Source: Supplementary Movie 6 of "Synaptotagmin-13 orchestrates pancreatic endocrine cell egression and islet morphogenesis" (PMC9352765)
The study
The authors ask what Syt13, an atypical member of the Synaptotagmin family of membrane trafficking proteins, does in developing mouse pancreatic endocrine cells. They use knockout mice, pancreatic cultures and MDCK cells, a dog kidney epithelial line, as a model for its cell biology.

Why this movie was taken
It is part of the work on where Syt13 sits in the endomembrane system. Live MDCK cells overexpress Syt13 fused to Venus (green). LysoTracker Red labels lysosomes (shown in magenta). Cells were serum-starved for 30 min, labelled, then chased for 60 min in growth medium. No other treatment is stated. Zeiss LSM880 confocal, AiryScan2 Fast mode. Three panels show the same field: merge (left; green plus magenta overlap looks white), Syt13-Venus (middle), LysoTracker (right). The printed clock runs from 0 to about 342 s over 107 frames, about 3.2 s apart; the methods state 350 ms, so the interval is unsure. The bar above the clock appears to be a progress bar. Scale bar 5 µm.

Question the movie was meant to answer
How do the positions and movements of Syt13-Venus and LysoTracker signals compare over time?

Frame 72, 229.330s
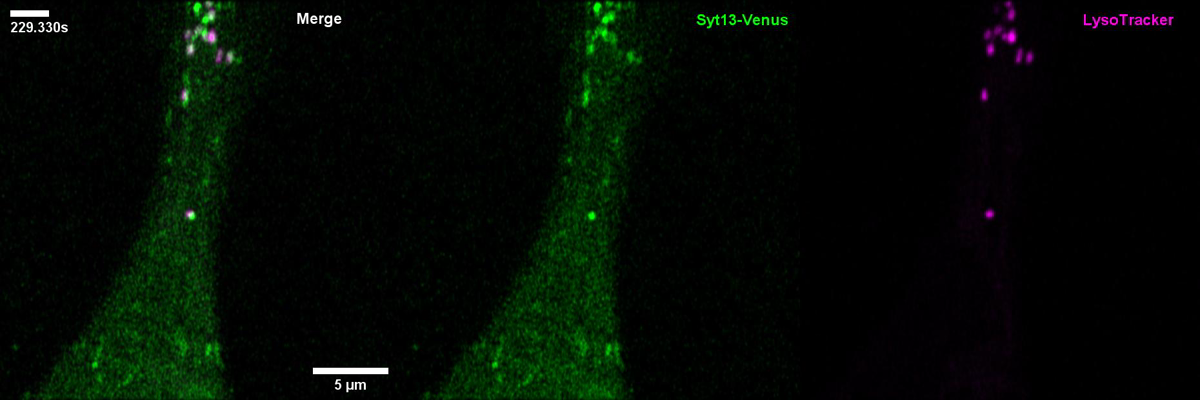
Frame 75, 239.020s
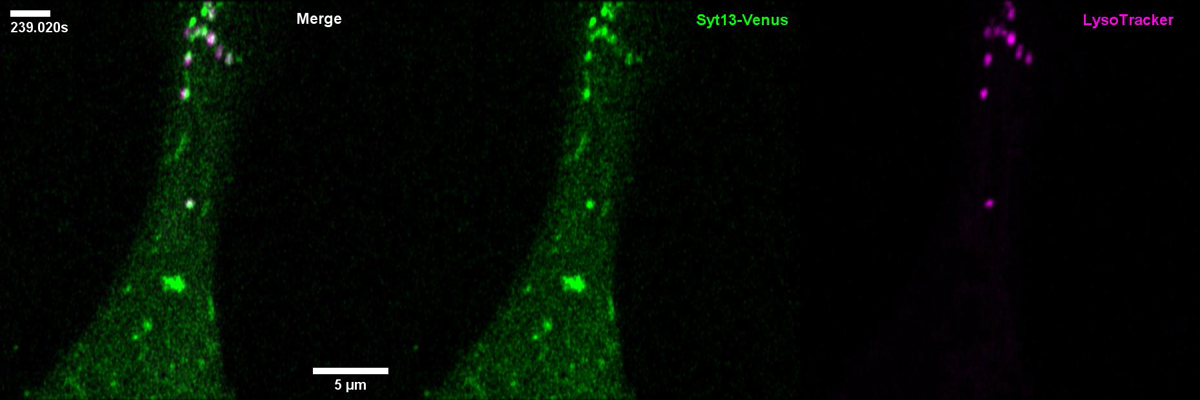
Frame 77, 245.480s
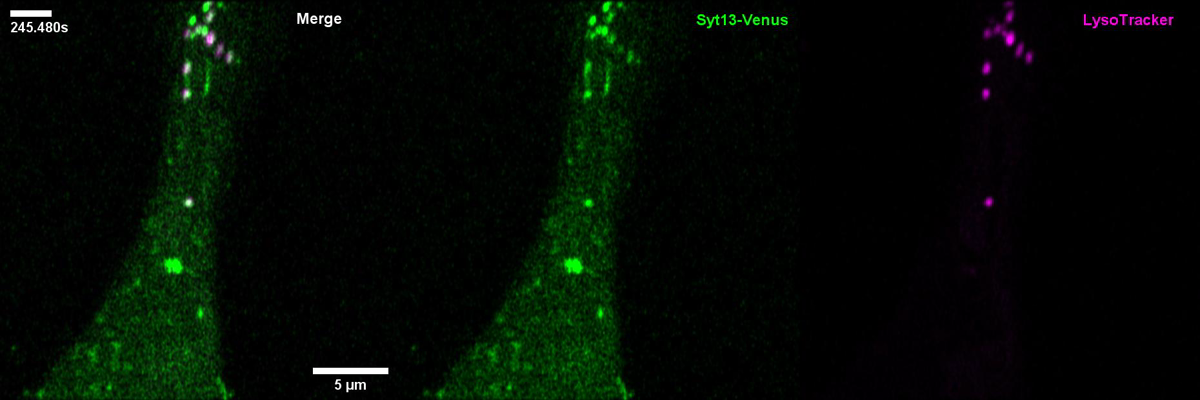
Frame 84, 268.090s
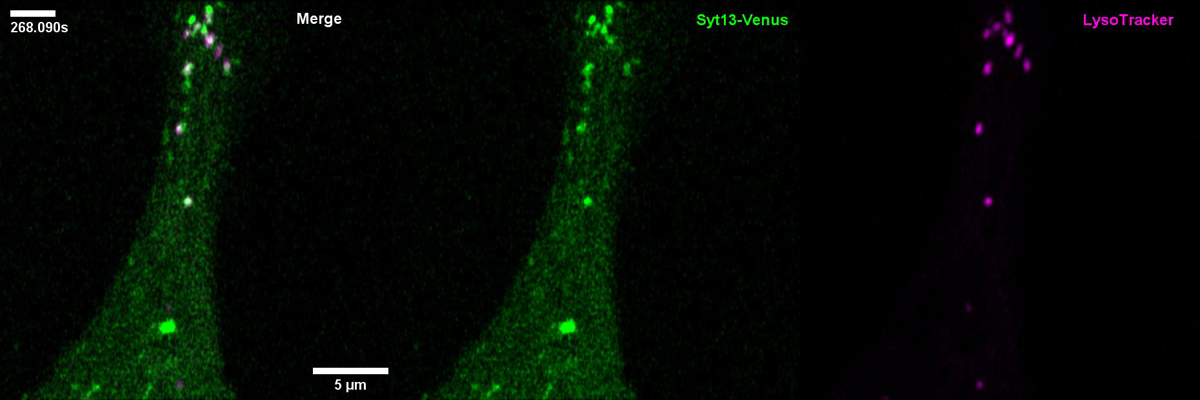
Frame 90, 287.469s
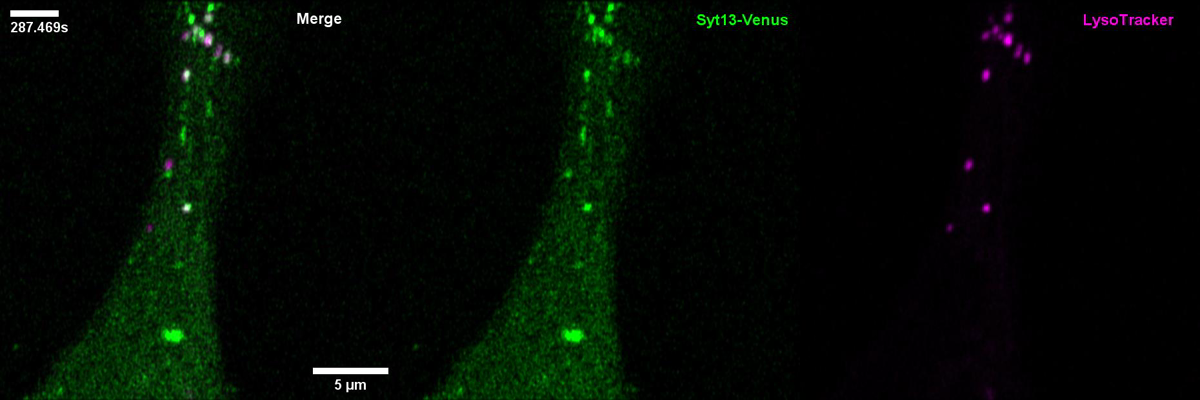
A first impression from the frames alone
A Syt13 strand without acid spans two acidic organelles, lengthens as they part, then becomes beaded. Seen: an acidic organelle lies on an elongated Syt13 profile at about 229 s. A strand without detectable LysoTracker spans two acidic bodies at 245 s while they are about 1.7-2.2 µm apart. As they separate to about 4 µm it lengthens and looks beaded by 268 s, with separate profiles later. Known: late endosomes and lysosomes can form tubules that stretch and break, and nutrient restoration can alter lysosomal membrane dynamics. These cells were starved and then returned to growth medium. Inference: Syt13 may enter a tubule drawn from an acidic organelle and be sorted away by fission. Several carriers on one track would look the same.

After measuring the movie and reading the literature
Acidic organelles pass along an existing Syt13 strand
In one event in one cell, a thin Syt13-labelled strand that seems to be pulled out between two separating acidic organelles was already there before the lower organelle arrived, and it did not stretch to follow that organelle when it left.

What cannot be tested comes first: no bleaching, membrane marker or live identity marker exists here, and this is one event in one cell.

Acidic organelles in this cell arm shuttle along a narrow corridor. The first reader saw a Syt13 strand between two of them that seemed to be pulled out, to lengthen and to break up. The strand is real; its pulling out is not supported.

In 6 of 6 frames at 245-261 s (f77-82) Syt13 fills the space between two acidic bodies 1.7-2.9 µm apart, with LysoTracker near background; lines shifted sideways are empty. Misregistration and repeated frames are excluded. The bridge is unique: none of 248 other acidic pair-frames shows one.

The history matters. The same site already holds acid-free Syt13 in 16 of 16 frames f56-71, against 3 of 55 earlier frames. The lower body leaves the cluster only at f70-72, stopping near the far end of that profile; the upper follows at f75-77. So the strand was not first drawn between them. Filled length does grow as the gap opens, to about 1.5 µm, in keeping with uncovering it. But when the pair part from 2.9 to 4.3 µm it falls to 1.0 µm and the lower third of the gap is empty in most frames. Beads cannot be told from separate puncta.

The best reading, inferred, is an elongated Syt13 carrier without detectable acid, or a file of them, on a track that lysosomes also use. Such streaks recur (50 detections in 39 of 107 frames, 12 at this site), appear in Movie 5 and are pictured in Supplementary Fig. 8f and Fig. 5j.

Against this reading: the site passes the test in only 10 of 19 frames from f72 to f90, partly because organelles cover it, so one lasting object is inferred. A weak acidic body lies at its top at f56-61, so an earlier acidic origin remains possible. Channels are probably recorded one after the other, which limits claims on moving spots.

The paper uses this movie for colocalization; the passages and figures opened do not discuss strands. The nearest opened paper describes marker-negative tubules leaving damaged lysosomes; reformation tubules and non-lysosomal tubules are also known. What is left as new is one Syt13 example, with cause and contact untested. Bleaching the strand, with LAMP1 and recycling markers at high speed, would decide.

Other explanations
Origin (exclusive):
1. Drawn out as this pair parts (first reader), about 5%. For: gap filled in 6 of 6 frames at 1.7-2.9 µm, filled length grows, lower body steps back at f81, and this bridge is unique among pair-frames (0 of 248). Against: present in 16 of 16 frames beforehand; does not follow after f82. Step-back is ordinary: 11 of 30 large consecutive-step pairs reverse in this film, two of them from this body (linking is nearest-neighbour and may include mislinks). A tether that snaps at f82-83 would give the later gap, but not the earlier presence.
2. Made from an acidic organelle before f56, then revisited, about 12%. For: weak acidic body at its top at f56-61. Against: no birth seen; green-only streaks nearby at f53-55.
3. Membrane fold or fixed surface patch, about 6%. For: faint stationary green bands elsewhere in the arm. Against: appears suddenly at f55-56 and changes shape.
4. Smear, bleed-through or channel delay only, about 2%. Against: no red counterpart, exact registration, many frames at one site.
Physical form, separate question: one tubule about 60%, several carriers on one track about 40%; not resolvable here.

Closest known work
Nearest: PMC12459091 (opened, passages): LRRK2-driven lysosomal tubules, negative for lysosomal membrane markers, moving on tyrosinated microtubules and resolving into vesicles that contact healthy lysosomes. Same: marker-poor strand beside lysosomes. Differs: damaged lysosomes, and tubules shown to emanate from them; here no origin from a lysosome is seen. What is left as new: only that an acid-free Syt13 strand can lie between acidic organelles, once.
PMC6697732 (opened, passages): autolysosome reformation tubules, LAMP1-labelled, scored at 8 h starvation; here 30 min starvation and refeeding, no LAMP1.
PMC5412567 (opened, passages): ER contacts promote endosomal tubule fission; fission not resolved here.
PMC8203412 (opened, passages): Rab10 tubules lacking Rab7/LAMP1, a precedent for non-lysosomal tubules.
PMC9541707 (opened, passages): Syt13 in insulin secretion; no tubules in the passages returned.
PMC10411645 (opened, passages): lysosome reformation background.
PMC8620464 (search result only): Syt13-Venus reporter.
Two Syt13 searches showed no Syt13 tubule paper.

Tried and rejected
First ridge test used a flank at the right; a neighbouring streak contaminated it (contrast -39 at f77); replaced by the quiet-frame reference and checked with sideways lines. A 99% threshold was too insensitive and its strand-end correlation returned no value. The first streak count printed nothing and was rerun. Search for a second bridge: none in 248 pair-frames. The site is also briefly filled in 3 of 55 frames before f56 (f47, f54, f55), so passing carriers can light it. My earlier wordings that the strand was "about 13" of the streak detections and that a streak came "from below" were corrected or dropped.

